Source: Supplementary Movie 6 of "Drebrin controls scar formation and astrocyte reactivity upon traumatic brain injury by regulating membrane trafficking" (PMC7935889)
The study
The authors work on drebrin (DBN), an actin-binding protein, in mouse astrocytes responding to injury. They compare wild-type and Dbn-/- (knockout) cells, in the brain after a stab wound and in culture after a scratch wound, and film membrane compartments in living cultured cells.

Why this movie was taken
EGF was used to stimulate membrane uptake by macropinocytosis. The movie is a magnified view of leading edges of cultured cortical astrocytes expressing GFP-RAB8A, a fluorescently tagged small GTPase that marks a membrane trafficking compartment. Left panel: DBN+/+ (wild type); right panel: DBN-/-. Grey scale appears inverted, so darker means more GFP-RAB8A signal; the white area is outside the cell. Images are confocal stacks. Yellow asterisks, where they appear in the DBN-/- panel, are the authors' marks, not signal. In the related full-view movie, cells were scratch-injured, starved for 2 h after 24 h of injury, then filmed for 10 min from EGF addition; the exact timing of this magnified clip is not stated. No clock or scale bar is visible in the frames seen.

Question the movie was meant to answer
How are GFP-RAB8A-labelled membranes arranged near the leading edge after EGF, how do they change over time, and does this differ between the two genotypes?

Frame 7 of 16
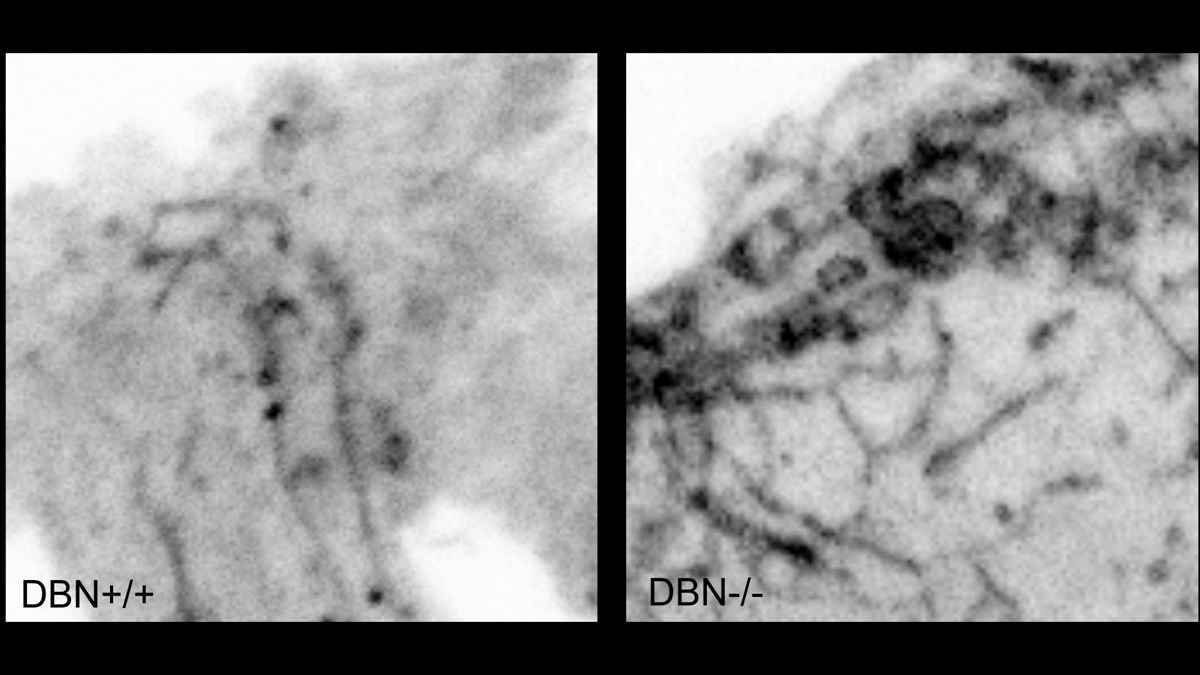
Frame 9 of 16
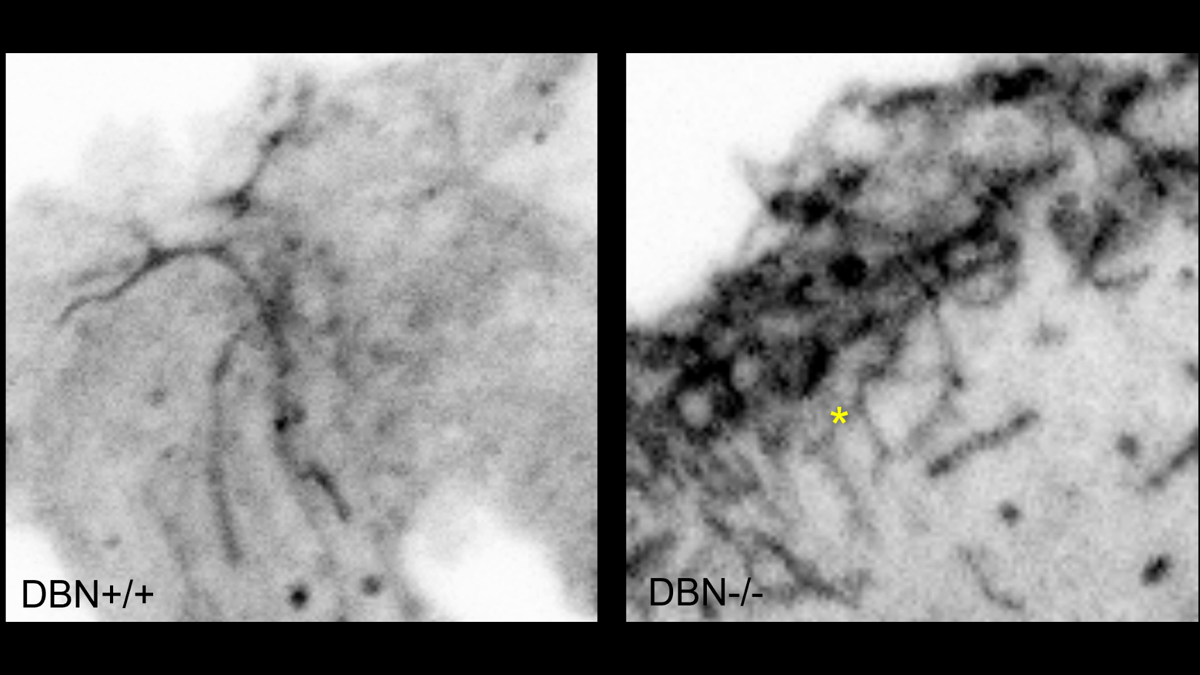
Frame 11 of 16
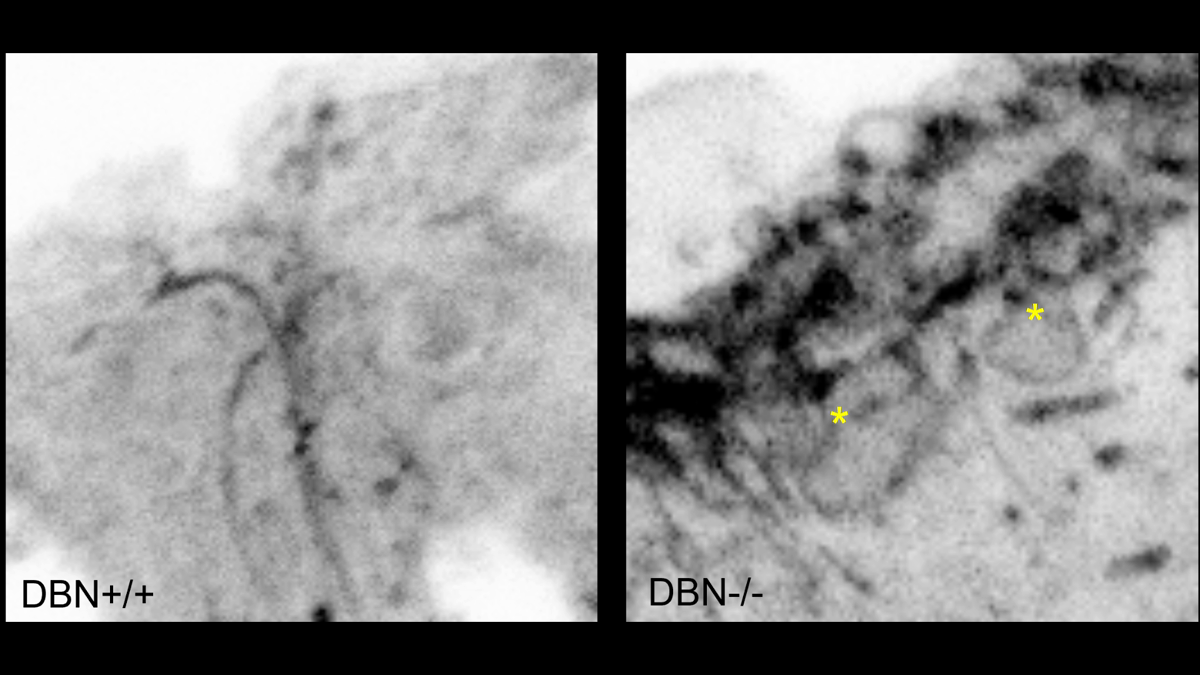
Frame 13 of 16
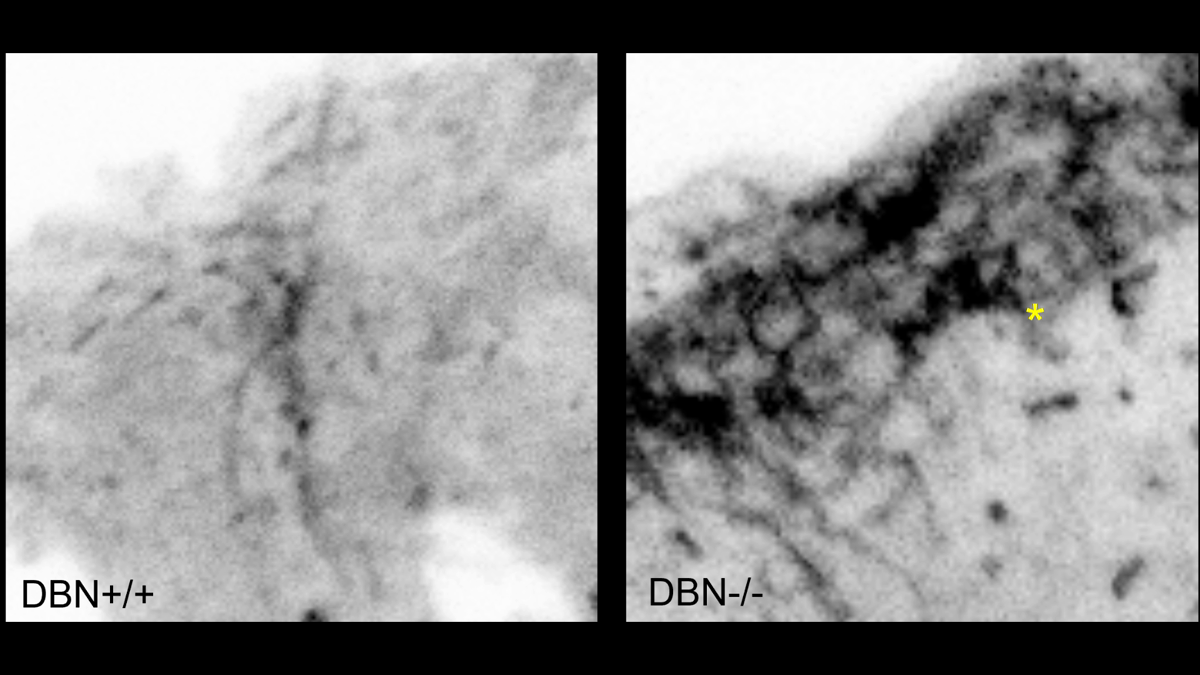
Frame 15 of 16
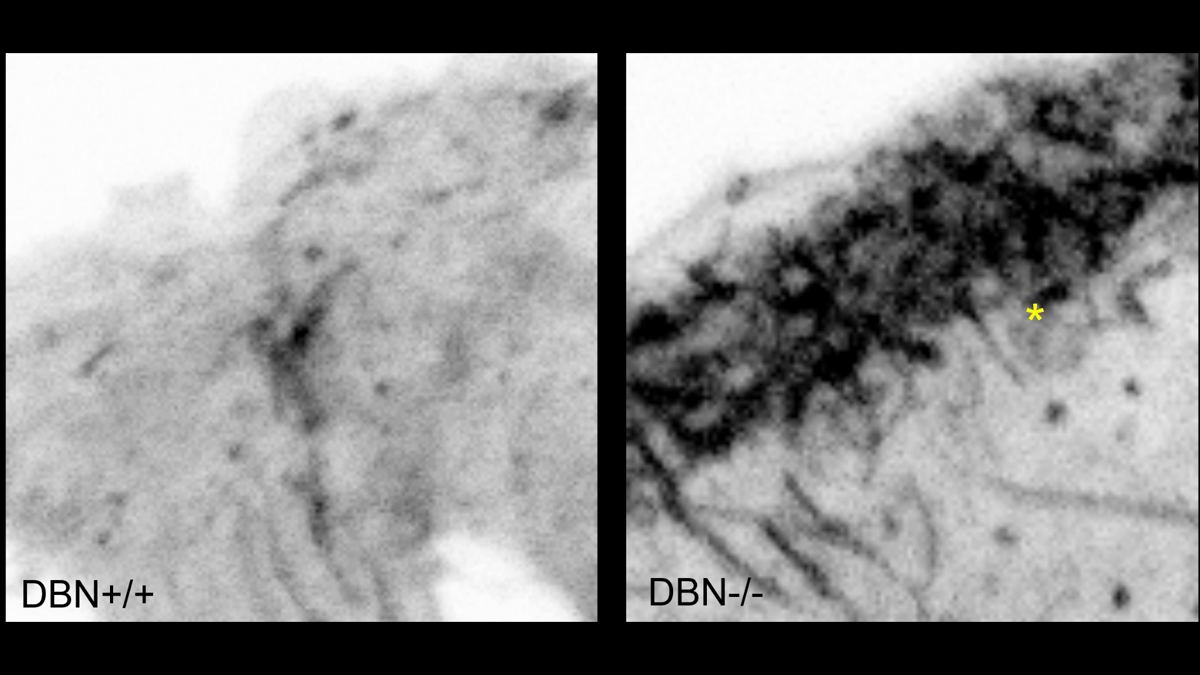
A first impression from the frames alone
RAB8A tubule-like strands, a large two-lobed compartment and inward tubules follow one another at the same site. Seen: curved strands enclose pale pockets here in frames 8-9. A sharp two-lobed outline replaces them in frame 10, becomes broad and faint in frame 11 and irregular in frame 12. Long tubules trail inward from the region in frames 12-14. Known: macropinosomes can tubulate as they shrink, and some RAB10-positive cups in RAW264 macrophages turn into tubules (PMC8203412). Inference: the unusual part is the front of the sequence. Pre-existing RAB8A tubules may wrap around, fuse with or inflate into the vacuole, so tubule and vacuole could be interchangeable states of one membrane system, rather than the vacuole coming only from a ruffle at the edge. Alternatives are a macropinosome arriving from out of focus, or strands that were always the cut edges of a curved wall.

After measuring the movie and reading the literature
A vacuole appears beside pre-existing membrane tubules
In one EGF-treated astrocyte lacking drebrin, one large two-lobed bubble of membrane (already marked by the authors) appeared between two frames among long-lived membrane tubules whose earlier positions did not foreshadow its outline; whether tubules joined it is untested.

What cannot be tested comes first. Whether strand and vacuole share one membrane, and whether the vacuole holds outside fluid, needs fast volumes, dextran and a membrane marker. This movie offers one marker, projected stacks, roughly 30-40 s per frame, and one event in one cell, with no independent repeat.

When EGF is given to a drebrin-null astrocyte, RAB8A membrane piles up beneath the leading edge and vacuole-like compartments briefly open there. The first reader noticed that one opens where curved RAB8A strands lay, and proposed that tubule and vacuole may be interchangeable.

The vacuole is real. Frame 10 shows a continuous two-lobed outline absent in frame 9. Ridge strength along it jumps from 3.4 to 8.9, then falls to 6.9 and 4.2, while the lumen darkens against steady cytosol. Registration is within 0.3 px here. The whole site does not change unusually between frames 9 and 10 (correlation 0.66), so it is the outline that is sudden.

The strands are real but belong to a polygon seen from about frame 3-4. If the vacuole were built on them, its outline might be foreshadowed. It is not: in frames 4-9, 40-81% of shifted positions fit the outline as well or better, whereas in frames 10-12 none of more than 100 per frame does. A strand and bright blob on the right flank appear, by eye, to persist. A pale pocket at the band's margin in frames 7-9 may be the forerunner (inferred).

Some measurements favour the reader. The polygon's left limb and junction vanish in frame 10, site strand density falls from 21 to 13 and recovers to 24 by frame 13, and nearby strand length was already falling. The left region changes similarly, and the band-edge measure is weak. Partial docking or absorption is therefore not excluded (about 15-18%). Inward tubules are no denser afterwards than in frames 5-9.

Movie 5 is the same cell. Movie 7, without EGF, shows no such sequence in sampled frames; Movies 3 and 4 could not test it.

The paper reports cisterns that emerge and rapidly disappear, and Fig S7A marks this vacuole. Fig 4C and its text describe tubules originating at cisterns. Published work shows cups becoming Rab10/Rab8a tubules and immature macropinosomes fusing back.

Verdict: an already illustrated vacuole opening among older tubules, most likely macropinosome-like (about 65%, inferred). Tubule-to-vacuole conversion is unsupported rather than disproved.

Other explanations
1) Partial fusion or docking of some tubules with a nascent vacuole: about 18%. For: lost left limb and junction, density drop. Against: no prefiguring; similar density change in the left region. Not excluded. 2) Tubules inflate into, or are wholly consumed by, the vacuole: about 8%. For: same as above. Against: no prefiguring; the right strand appears to persist; 640 px of strand (about 19-25 um) gives about 12-16 um2 at an assumed 0.2 um width against a flat minimum of 24-43 um2, though the wider network could supply more. 3) Ruffle or cup wall, or vacuole entering from another depth: about 8%. For: lumen grey changes 180-157-125 and sharpness drifts. Against: cytosol grey is steady, 193-198 in f9-12, which is weak evidence on depth. 4) Splice, drift or display artefact: about 1%; registration is steady in f9-16 and the authors plot the event.

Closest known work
Nearest: the source PMC7935889 (opened): same vacuole and its short life, and tubules originating at cisterns; it lacks the tubule-first idea. Nearest other paper, PMC8203412 (opened): Rab10-positive premacropinosomes become tubules in RAW264 macrophages, with Rab8a on both; direction is cup to tubule, the opposite of the proposal. PMC8325962 (opened): macropinosomes tubulate, and those that fail to mature fuse back with the plasma membrane and disappear; other markers and cells. PMC8113518 and PMC11980590 (search abstracts only): Rab8 tubular recycling endosomes and long tubular membranes. Left as new: only the note that a strand polygon preceded this one vacuole at its site, which the rim test does not link to it.

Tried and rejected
Rim test on the second vacuole: rejected as insensitive, since the ring fails when visible (f11 55%, f12 86% of shifts as good or better; f6, before it, 11%). Unshifted rim overlap: f5-9 give 39-70% of shifts as good or better and f10 gives 0 of 254, agreeing with the local-fit test. Strand density by column: the automatic band edge sat at its limit on the left in f1-8 and jumped at the site in some early frames, so these numbers are weak either way. Membrane budget: depends on an assumed width and inconsistent scale bars. Persistence of the right strand was judged by eye, not tracked by software. Search for tubule-to-vacuole inflation returned no matching paper; that is not proof of absence.

